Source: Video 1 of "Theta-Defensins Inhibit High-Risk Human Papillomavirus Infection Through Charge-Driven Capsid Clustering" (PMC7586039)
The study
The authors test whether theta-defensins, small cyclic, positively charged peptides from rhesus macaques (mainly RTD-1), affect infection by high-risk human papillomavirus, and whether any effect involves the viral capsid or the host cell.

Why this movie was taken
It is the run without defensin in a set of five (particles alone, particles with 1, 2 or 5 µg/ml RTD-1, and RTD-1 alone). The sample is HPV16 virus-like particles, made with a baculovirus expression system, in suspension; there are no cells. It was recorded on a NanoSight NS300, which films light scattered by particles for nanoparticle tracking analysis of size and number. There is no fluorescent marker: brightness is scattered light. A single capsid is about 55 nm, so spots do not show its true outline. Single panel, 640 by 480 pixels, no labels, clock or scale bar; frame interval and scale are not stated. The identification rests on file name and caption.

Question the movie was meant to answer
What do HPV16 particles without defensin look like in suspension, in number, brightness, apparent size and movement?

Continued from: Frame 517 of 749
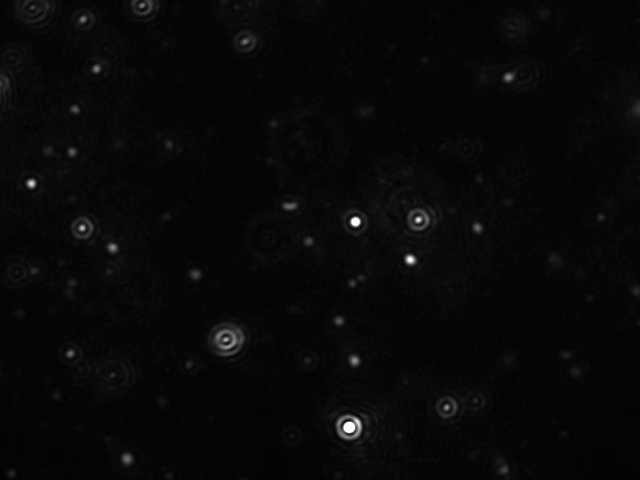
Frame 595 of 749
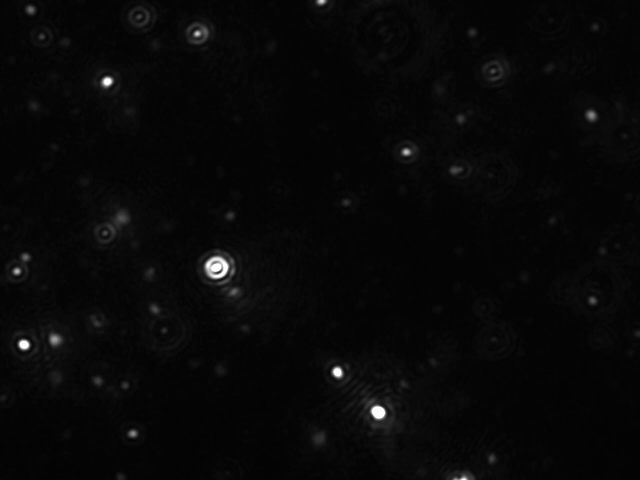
The suspension stays dispersed while the flow again renews it, and a pair of saturated scatterers entering low in the field gives the clearest binding test of this interval. The two first roughly hold their spacing while their axis turns from level to diagonal, then widen to nearly half again that gap, so rigid attachment is unlikely. Their centres lie several spot-widths apart, and one spot is already far wider than a capsid, so these are not capsids in contact, which would merge into one spot. Independent diffusion suffices. Fringes between them turn with the pair, staying across its axis, as interference between their scattered light predicts. This strengthens the case against a material bridge.

Two more very strong bodies enter upstream, probably clusters or production debris; bright bodies keep arriving without defensin, though unevenly. One dims into uneven rings, then recovers, consistent with tumbling or changing light.

A ringed body seen earlier also fades and returns before leaving. The earlier association candidate stays unresolved: the two keep close but separate ringed centres until the faint partner is lost near the field's edge.

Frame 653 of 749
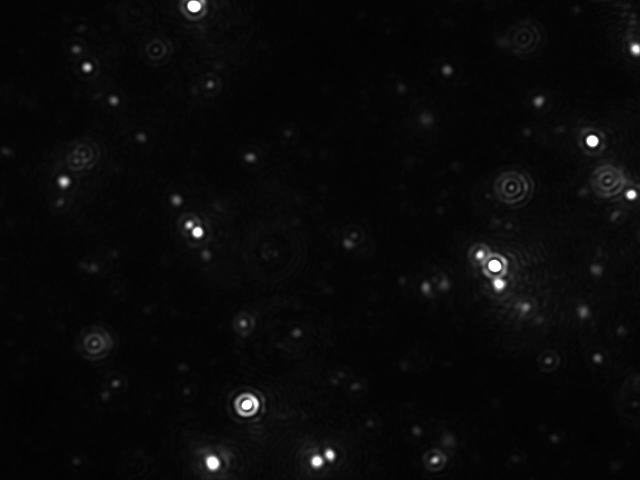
The suspension remains dispersed while flow again brings in new particles, but a tight triplet now forms the strongest association candidate of this interval. A pair from the lower left widened to about 1.7 times its starting gap, then closed to near contact. The leader, at first lobed, meanwhile separated from a satellite beneath it. Three centres remain visible, so diffusion and crossing depths explain this at least as well as binding.

The saturated low pair kept its spacing within roughly a tenth while its axis swung to level and partly back, until the leader left. Yet the two jittered relative to each other about as much as two unconnected strong particles do, across a gap of about eight spot-widths. Steady spacing here is therefore probably chance within a shared flow, and a tether is not supported.

The bright mid-field body dims to broad rings, while what is probably one satellite passes from behind it to ahead, brightens and pulls clear. That argues against capture. Other very strong bodies enter upstream, so clusters or production debris probably remain part of this defensin-free baseline.

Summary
HPV16 virus-like particles are L1 protein shells without cells or genome, so their behaviour here is physical: diffusion, carriage by flow and any sticking. At frame 37, dozens of separate scatterers already ranged from barely visible to saturated. Bulk flow carried nearly all the same way. It roughly doubled in speed from the opening frames to about frame 320, then held steady. On top of it each particle wandered at random: its spread grew about in proportion to time, similarly along and across the flow, with uncorrelated steps. Diffusion therefore accounts for most short-term changes in spacing. Depth-dependent flow adds a smaller part, clearest for two very defocused bodies that lagged by a fifth to a quarter (frames 43–87, 465–493).

Close groups repeatedly formed and opened: the bright cluster at frame 111 was coming apart by frame 131, and another lost its leading satellite by frame 283. Strong bodies flickered independently of each other, probably from tumbling, focus or uneven light. Flow had replaced most particles by frames 283, 361, 439, 517 and 595, so later views sampled new particles rather than one ageing population. The triplet at frame 653 lost its ringed member by about frame 666; its other two stayed close to the field's edge. I saw no network, growing mass or confirmed lasting aggregation through frame 749.

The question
The movie answers partly. Without defensin, the preparation is mostly dispersed, with dozens of visible scatterers per view (frames 37, 163, 283, 653). Brightness is very uneven: many faint spots, fewer saturated bodies. The brightest tenth or so nevertheless diffuses about 60% as fast as the faintest quarter, implying an average diameter only about 1.7 times larger; with sixth-power scattering that is enough for a large brightness range. Small clusters and bright bodies occur here, so isolated ones in treated runs would not by themselves show an RTD-1 effect. Large, irregular saturated masses, which appear in the three RTD-1-treated runs, are absent here. The run of RTD-1 alone is almost empty, so the peptide by itself does not supply such scatterers.

True size and concentration remain unanswered: spots and rings do not outline capsids, and scale, frame interval and sampled volume are unstated. Capsids in direct contact would merge into one spot, so only brightness and diffusion could reveal small aggregates.

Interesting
1. Very strong scatterers recur (frames 111, 163, 653). They could be pre-existing capsid clusters, vesicles or carried-over baculovirus. Heterogeneity is clear; identity is uncertain. In other work, fresh HPV16 particles repelled each other only weakly and many lay in clusters on electron microscopy grids [PMC4757414], and baculovirus is hard to separate from virus-like particles [PMC7466501]. Gradient fractionation, electron microscopy with L1 immunogold, and a mock preparation lacking L1 could distinguish these.

2. Some strong bodies alternate between lobed and compact forms, notably the lumpy body followed from frame 85 to 205 and another from frame 385 to 421. This could be an irregular cluster tumbling; I am moderately confident in tumbling, less in composition. Faster imaging with flow stopped, plus depolarised scattering and correlative electron microscopy, would test it.

3. The saturated low pair (frames 567–625) kept a fairly steady gap for a time while turning, yet its members jittered like independent particles about eight spot-widths apart. Chance companionship in a shared flow is the better reading; I have low confidence in any tether. Three-dimensional tracking without flow, compared across dilution and salt, would test whether pairing exceeds chance and depends on charge.

